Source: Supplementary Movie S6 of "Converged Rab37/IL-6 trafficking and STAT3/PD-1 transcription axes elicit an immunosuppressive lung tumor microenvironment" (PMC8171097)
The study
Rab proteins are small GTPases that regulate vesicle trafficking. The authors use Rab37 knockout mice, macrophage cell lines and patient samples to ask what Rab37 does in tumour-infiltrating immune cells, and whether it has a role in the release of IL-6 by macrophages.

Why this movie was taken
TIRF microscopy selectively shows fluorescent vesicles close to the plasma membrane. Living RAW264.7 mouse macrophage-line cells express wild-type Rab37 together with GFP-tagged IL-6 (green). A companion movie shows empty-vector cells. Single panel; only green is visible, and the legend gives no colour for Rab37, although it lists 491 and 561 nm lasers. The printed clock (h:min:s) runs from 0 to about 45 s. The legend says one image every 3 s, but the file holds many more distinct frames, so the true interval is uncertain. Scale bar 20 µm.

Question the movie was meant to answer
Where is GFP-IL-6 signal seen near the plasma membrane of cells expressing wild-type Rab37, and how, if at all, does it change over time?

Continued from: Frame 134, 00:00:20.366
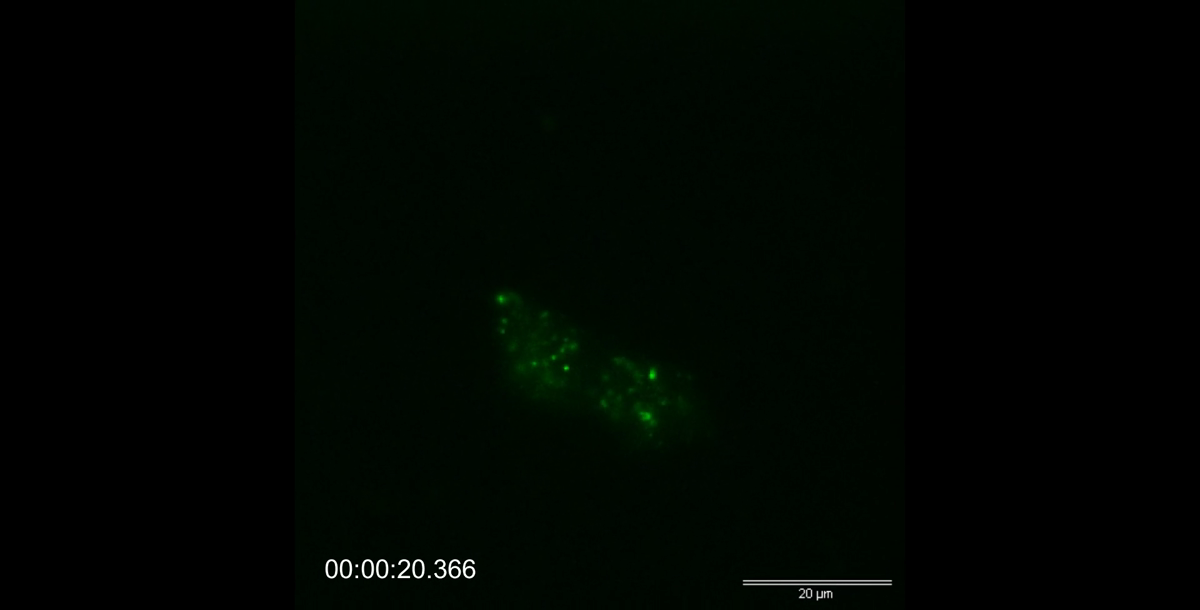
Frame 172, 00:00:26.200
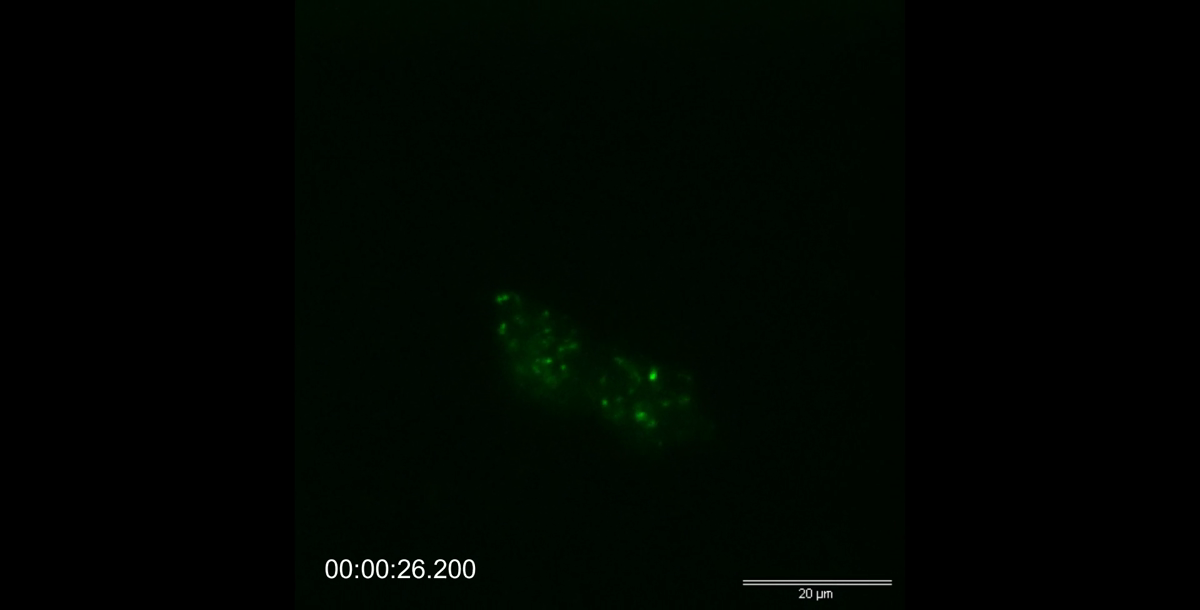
The macrophages keep regrouping IL-6 carriers at the adherent membrane, and the total near the surface does not visibly fall. At the first cell's narrow tip, the single bright spot resolves by about 24 s into two puncta roughly 1 µm apart, so it was probably a cluster or a compartment that divided. Just behind it, the two recurrent spots close up again into one elongated patch, as they have before. In the central row, the middle carrier shifts about 0.7 µm toward the cell's outer side at about 22.5 s and then stays bright, while the carrier beside the row holds until about 25 s and dims with little displacement. No track or spreading cloud supports transfer or release.

In the second cell, the hooked group opens into a broad patch and a separate punctum nearly 2 µm away, favouring packed carriers over one bent tubule, although fission is possible. The curved line stays continuous over about 4 µm, either a tubule or carriers along a track. The outer bright carrier stays anchored, while weak puncta at the far side strengthen, probably by approaching the membrane.

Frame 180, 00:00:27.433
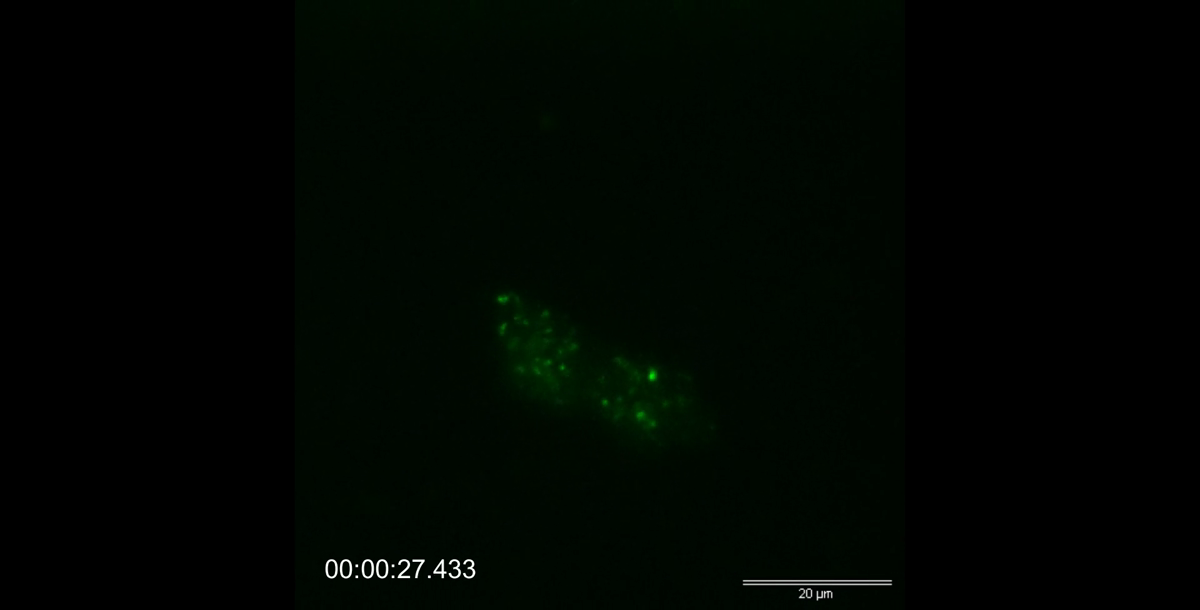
The macrophages continue to turn over IL-6 carriers at the membrane, gaining some in the first cell while the second cell's far side empties. Behind the first cell's narrow tip, two small puncta about 1.5 µm apart emerge from haze by about 26.8 s and persist, and another strengthens at the cell's outer side. They appear without a visible lateral approach, so they probably rose from deeper cytoplasm. The tip pair closes into one unevenly bright spot, suggesting renewed clustering. The streak facing the second cell resolves into two puncta about 2 µm apart, favouring separate carriers, although a tubule could have divided.

The far-side puncta that had just strengthened in the second cell fade to haze by 27.4 s, so their approach was brief. The curved line stays continuous and about equally bright along its length. The bright outer carrier also stays fixed, so bleaching or focus loss over this second cannot explain the far-side losses. No spreading cloud accompanies them, so withdrawal remains at least as likely as release.

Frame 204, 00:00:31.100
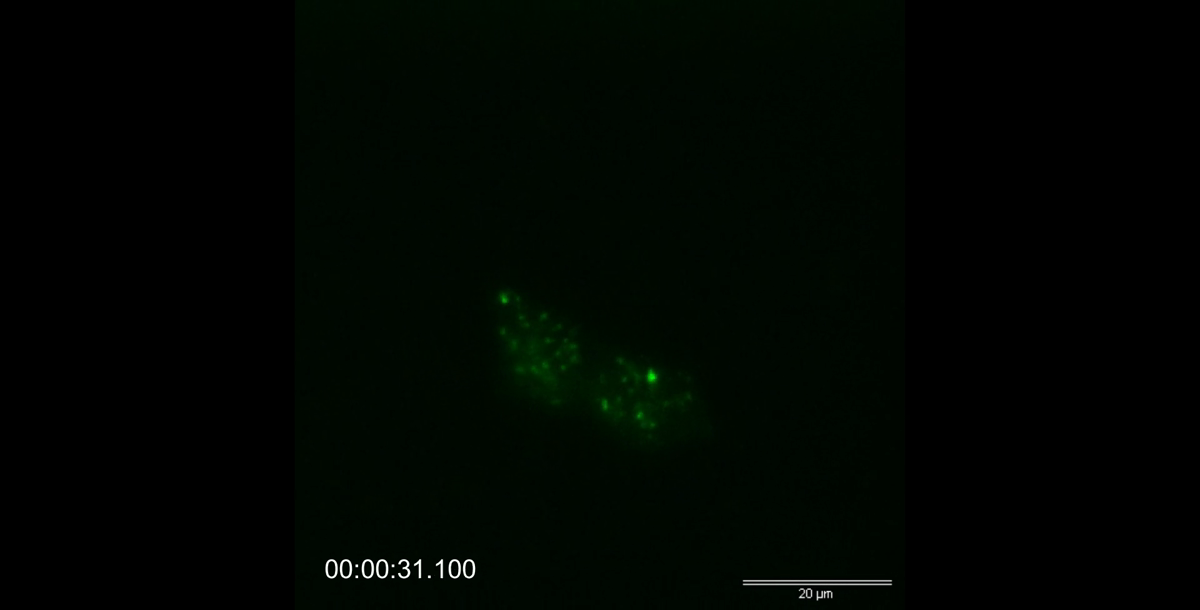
Both macrophages keep IL-6 carriers close to the membrane while individual ones change depth or shape. In the first cell, the bright carrier beside the central row dims from about 29.9 s almost in place, leaving a weak spot. The recurrent elongated patch behind the narrow tip shrinks to one dimmer punctum. Neither loss shows a spreading cloud, so withdrawal remains at least as likely as release. The tip cargo tightens into a compact spot by about 29.3 s and stays that way, which fits packing together or fusion between carriers.

In the second cell, the compact punctum facing the first cell dims by 28.7 s, then returns stretched to roughly 1.3 µm and bright by 31.1 s. It may be a tubule lying flatter against the membrane, or two adjacent carriers. The curved line keeps its course and its signal throughout; such persistence over seconds fits a stable tubule, or carriers closely packed along one track. Far-side puncta reappear after their earlier fading, suggesting repeated visits to the membrane, while the outer bright carrier stays anchored.

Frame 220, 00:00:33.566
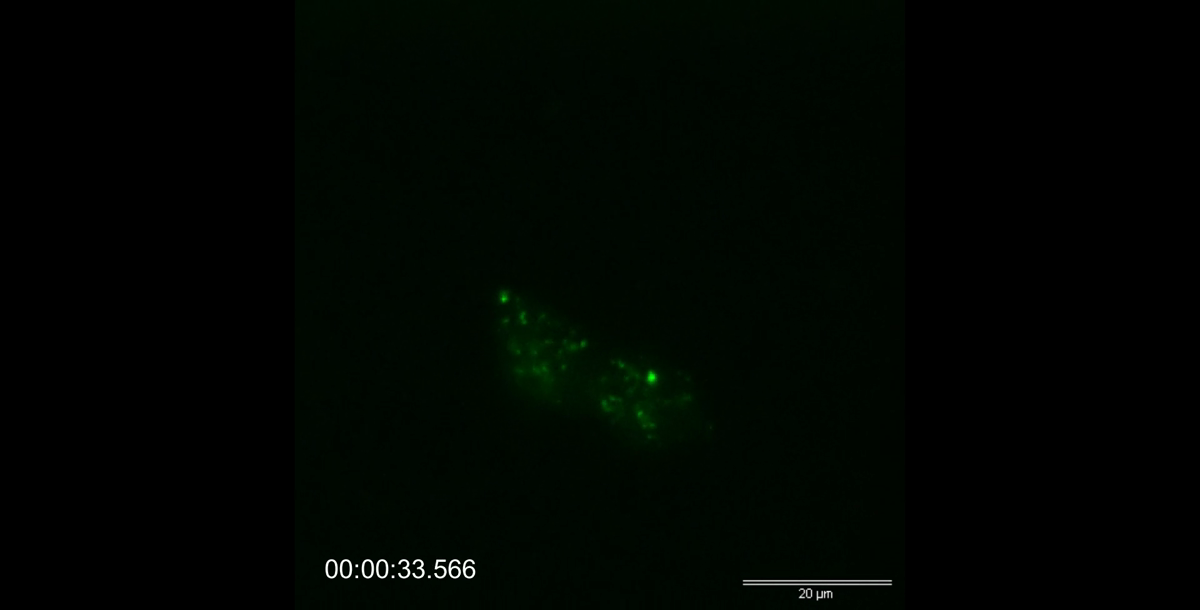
The first macrophage moves two IL-6 carriers outward along its adherent membrane while most others stay local. The punctum left from the recurrent patch on its outer flank advances about 1.5 µm toward the narrow tip over the interval, brightening at about 32.3 s and then softening. This steady course suggests motor-driven transport, at about 0.6 µm/s if the clock is right. On the side facing the second cell, cargo first gathers into a brighter patch, then stretches outward after 32.8 s and ends as a compact punctum about 1 µm nearer the neighbour, with weaker cargo behind it; a carrier probably left the cluster, although tubule fission could look similar. The two small puncta behind the tip brighten and draw together into an elongated patch. Deeper along the outer flank, one punctum roughly doubles in brightness for about half a second near 32 s, then dims as it creeps inward; it stays compact, so a brief closer approach or pH change is likelier than release.

In the second cell, the stretched carrier facing the first opens into an arc of small puncta, favouring adjacent carriers over one tubule. A faint punctum at its far edge becomes slightly clearer and persists. The curved line stays continuous, the bright outer carrier stays anchored, and no spreading cloud shows release.

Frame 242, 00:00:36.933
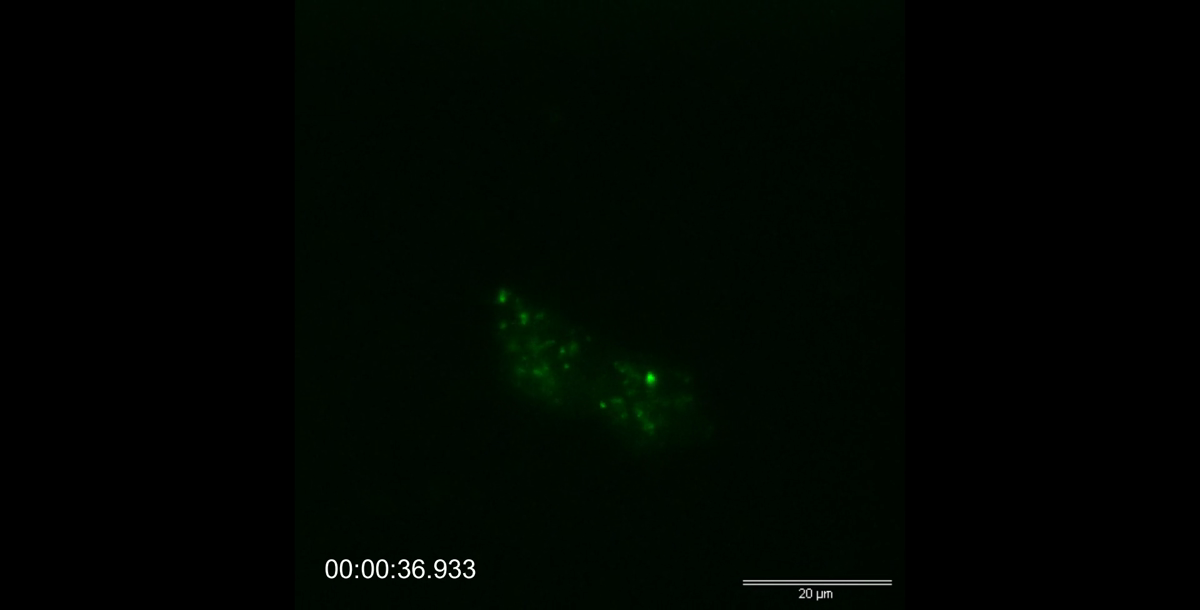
The macrophages are thinning out some IL-6 clusters at their facing sides while single carriers stay at the membrane. In the first cell, the punctum that had left the facing-side cluster moves up to about 1 µm farther out, mostly by 34.5 s, but dims sharply. A faint spot persists there, so the carrier probably withdrew only partly; partial cargo loss is possible, but no spreading cloud supports it. The carrier that advanced along the outer flank slips back about 0.7 µm, suggesting weak tethering or opposing motors. A thin streak about 2 µm long lies in the central region by the end, perhaps a tubule.

In the second cell, the arc facing the first breaks up by about 35.3 s. Its outermost punctum then brightens almost in place, probably settling nearer the membrane, about 2 µm from the remaining cargo. The curved line, continuous until about 35 s, grows patchy and weaker by the end, so a tubule may be fragmenting or withdrawing, or packed carriers dispersing. The far-edge punctum fades, so its stay at the membrane was temporary. The bright outer carrier remains anchored, so general bleaching does not explain these local losses.

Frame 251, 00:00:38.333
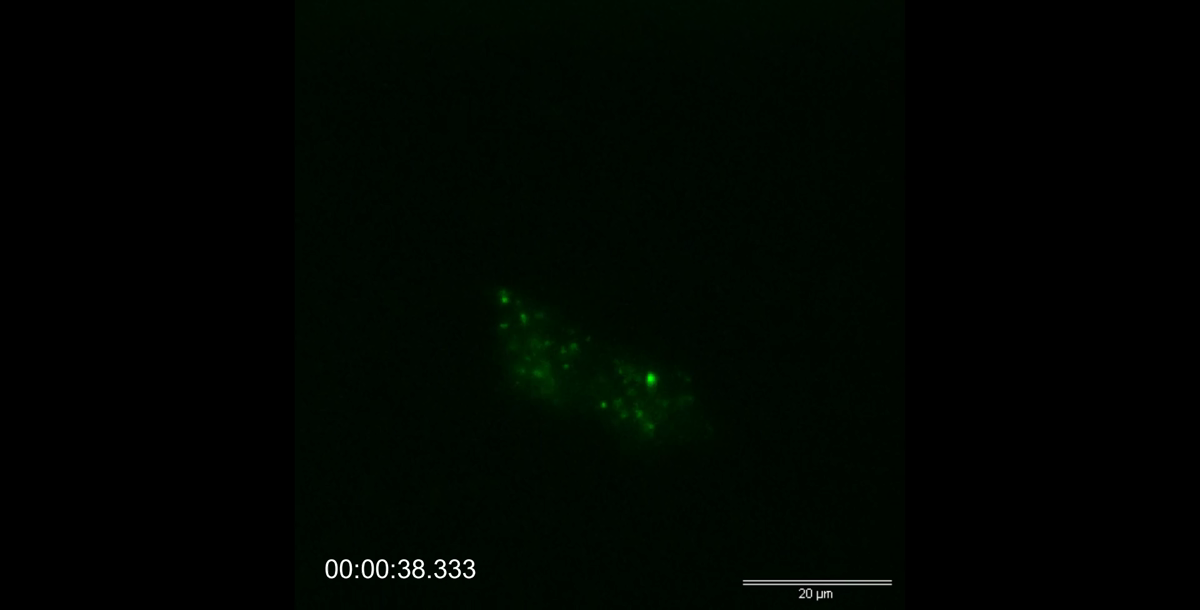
The macrophages resolve several elongated or clustered IL-6 structures into compact puncta, without a clear loss of cargo from the membrane zone. In the first cell, the thin central streak gives way by about 37.7 s to a single punctum lying along its former path, near the end facing the second cell. A tubule may have retracted or tilted inward, leaving a bulbous part in range, or one carrier may have remained while its neighbour withdrew. At the narrow tip, cargo separates into a bright spot and a weaker one, while the outer-flank carrier stretches sideways to about 1 µm but stays in place.

In the second cell, the curved line finishes breaking into small separate puncta and weakens, after lasting many seconds as a continuous structure. A tubule that fragments could do this as well as packed carriers that disperse, so its nature stays open. The inner group also loosens into small puncta. The punctum facing the first cell remains compact and nearly fixed, so its recent approach has lasted and it may be tethered. The bright outer carrier also stays anchored. No spreading cloud indicates release.

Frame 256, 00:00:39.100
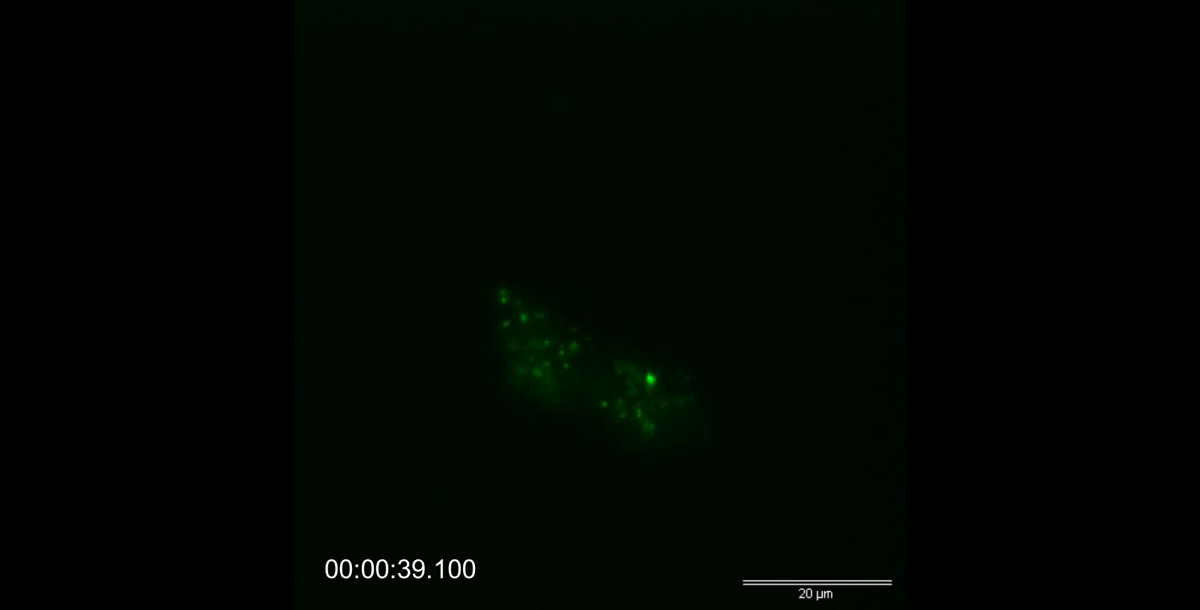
The macrophages mostly hold their IL-6 carriers in place over this short interval, with small changes in shape and depth. In the first cell, the outer-flank carrier that had stretched sideways becomes compact again almost at once and stays so, shifting less than 0.5 µm. That quick recovery suggests a flexible carrier briefly pulled or tilted, rather than one dividing, although two vesicles overlapping again could look similar. Just behind the tip, the elongated cargo also rounds up, while the puncta on the side facing the second cell keep their spacing, probably tethered or confined.

In the second cell, the punctum facing the first cell dims moderately without moving, so its tether seems to hold while its depth or cargo content changes. An inner punctum broadens into an uneven patch about 1 µm across, probably neighbouring carriers coming into range. The bright outer carrier stays anchored, and no spreading cloud indicates release.

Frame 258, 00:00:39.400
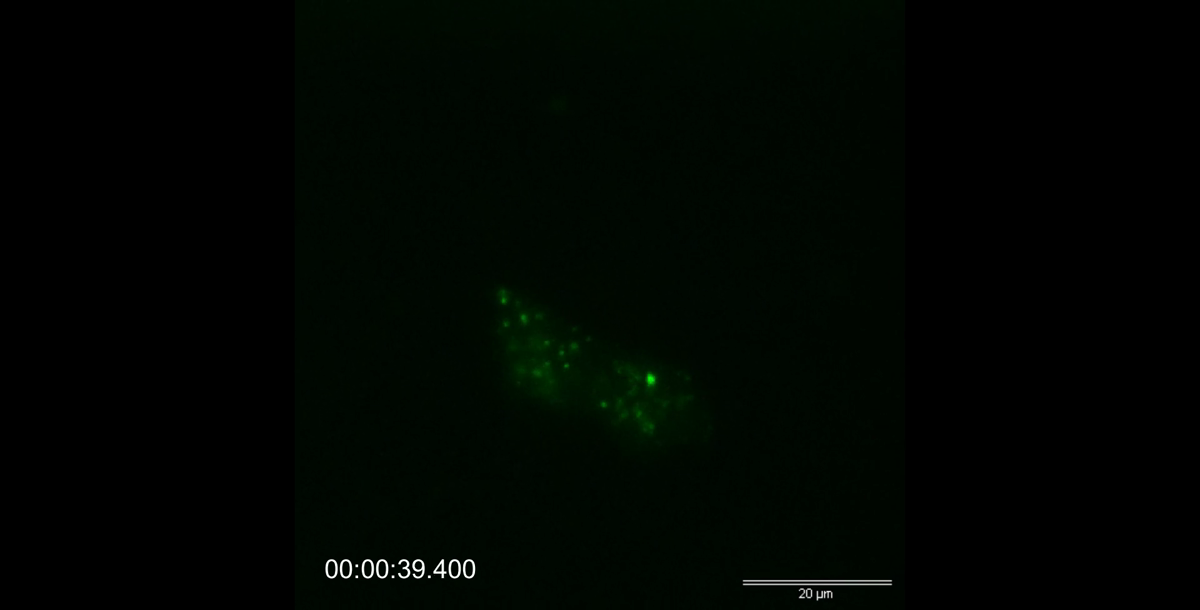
Over these 0.3 s the macrophages keep nearly all their IL-6 carriers in place, as expected if most are tethered or confined by cortical actin. Only one new image falls in this interval, because the file shows most images twice, so the few differences are a single step and most are close to flicker. In the second cell, two or three inner puncta soften and broaden without shifting measurably, while the punctum facing the first cell looks slightly rounder and brighter, so its recent dimming was probably a fluctuation in depth rather than cargo loss. The bright outer carrier stays anchored.

In the first cell, a faint spot at the edge nearest its neighbour becomes slightly clearer. It lies where the partly withdrawn carrier was last seen and may be that carrier edging back toward the membrane. The softening inner cargo may be tilting or moving slightly deeper, but with no carrier lost and no spreading cloud, release is still not shown.

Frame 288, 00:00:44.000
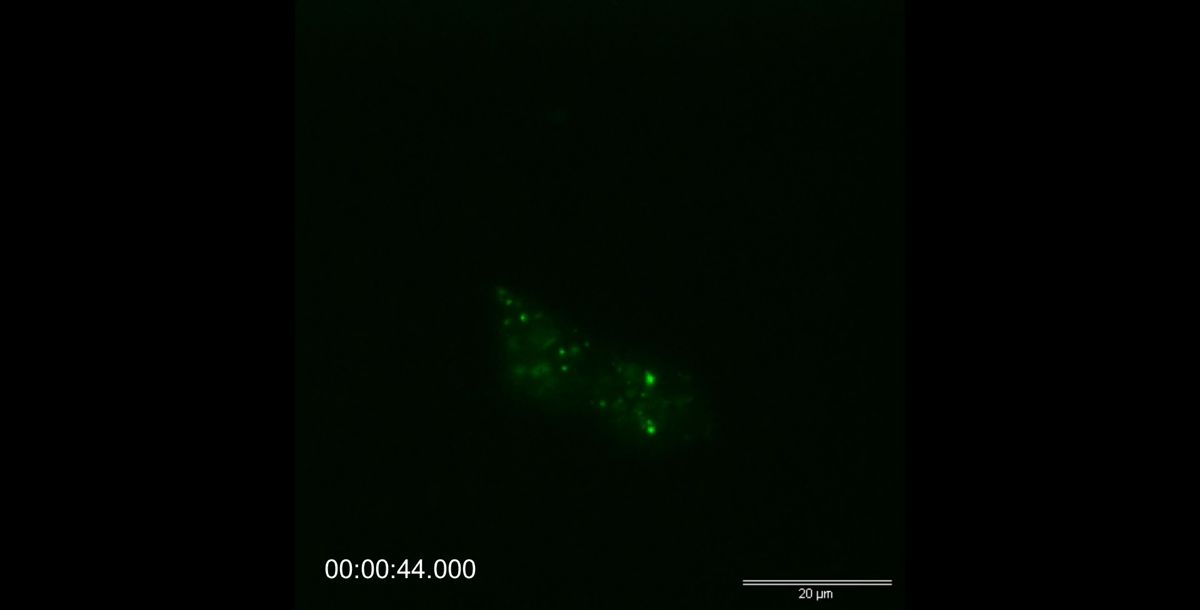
The second macrophage brings a new IL-6 carrier into the membrane zone near its edge and moves it across the footprint toward the cell's inner group. A punctum absent at 39.4 s appears faintly about 2 µm outside the inner group by 40.0 s and brightens by 40.9 s. It then creeps over 1 µm toward the group, at roughly 0.4 µm/s, and ends bright beside weaker cargo. It probably rose from deeper cytoplasm and was drawn along a track, though newly internalised IL-6 or recycling cargo is possible. Because it stays in the thin TIRF zone, its inward course along the footprint neither shows nor excludes delivery for release. Growth at the end could mean a closer approach or merging with a neighbour. A faint spot also appears outside the dimmed, still tethered punctum facing the first cell.

In the first cell, one tip punctum slips about 0.8 µm inward while its partner fades, showing that these were separable carriers. One central punctum gives way to a streak, perhaps a tubule. The outer carrier stays anchored, and no spreading cloud shows release.

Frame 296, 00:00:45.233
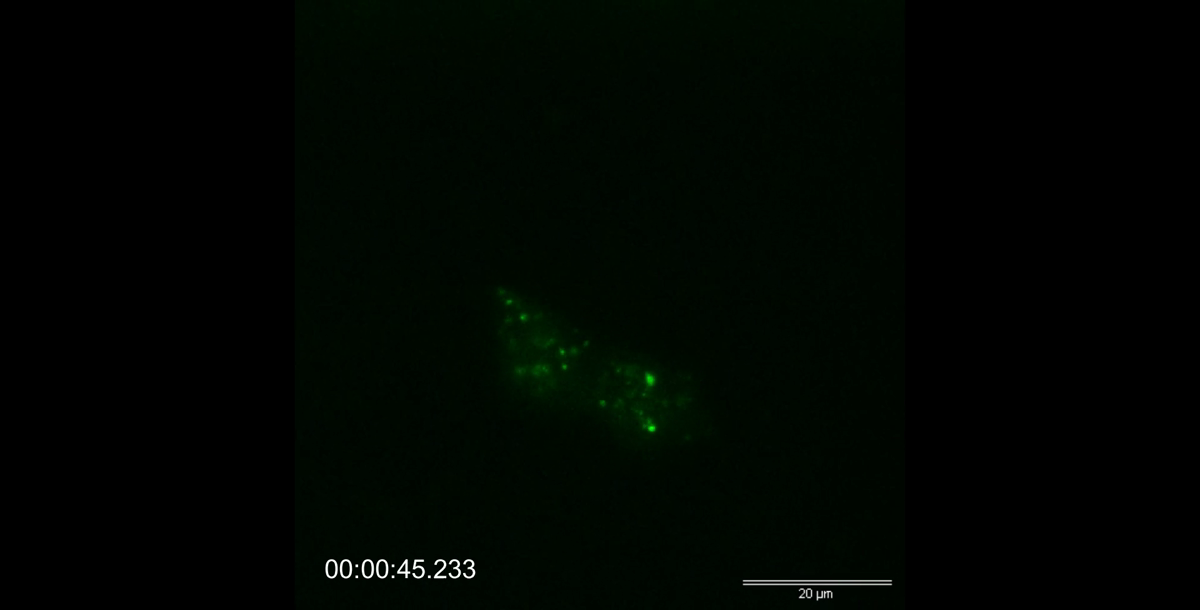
The second macrophage brings its inward-moving IL-6 carrier to rest beside the inner group. The carrier shifts only about 0.2 µm, stays bright and becomes more compact, while weaker cargo next to it remains separate, so it was probably captured on a tether rather than fused with its neighbour. It now matches the anchored outer carrier in brightness. The faint spot outside the punctum facing the first cell is gone by about 44.5 s, too dim for its fate to be judged. The far-side streak loosens into haze.

In the first cell, the central streak keeps its place and direction and only shortens slightly at the end, so it is steadier than the last one seen there. A small punctum behind the tip dims, probably as cargo tilts or withdraws.

At the end, both cells still hold many IL-6 carriers across their adherent surfaces. The movie shows repeated visits, local transport and long residence near the membrane, but no clear release. Without the Rab37 signal or a comparison with empty-vector cells, these behaviours cannot be attributed to Rab37 from this movie alone.

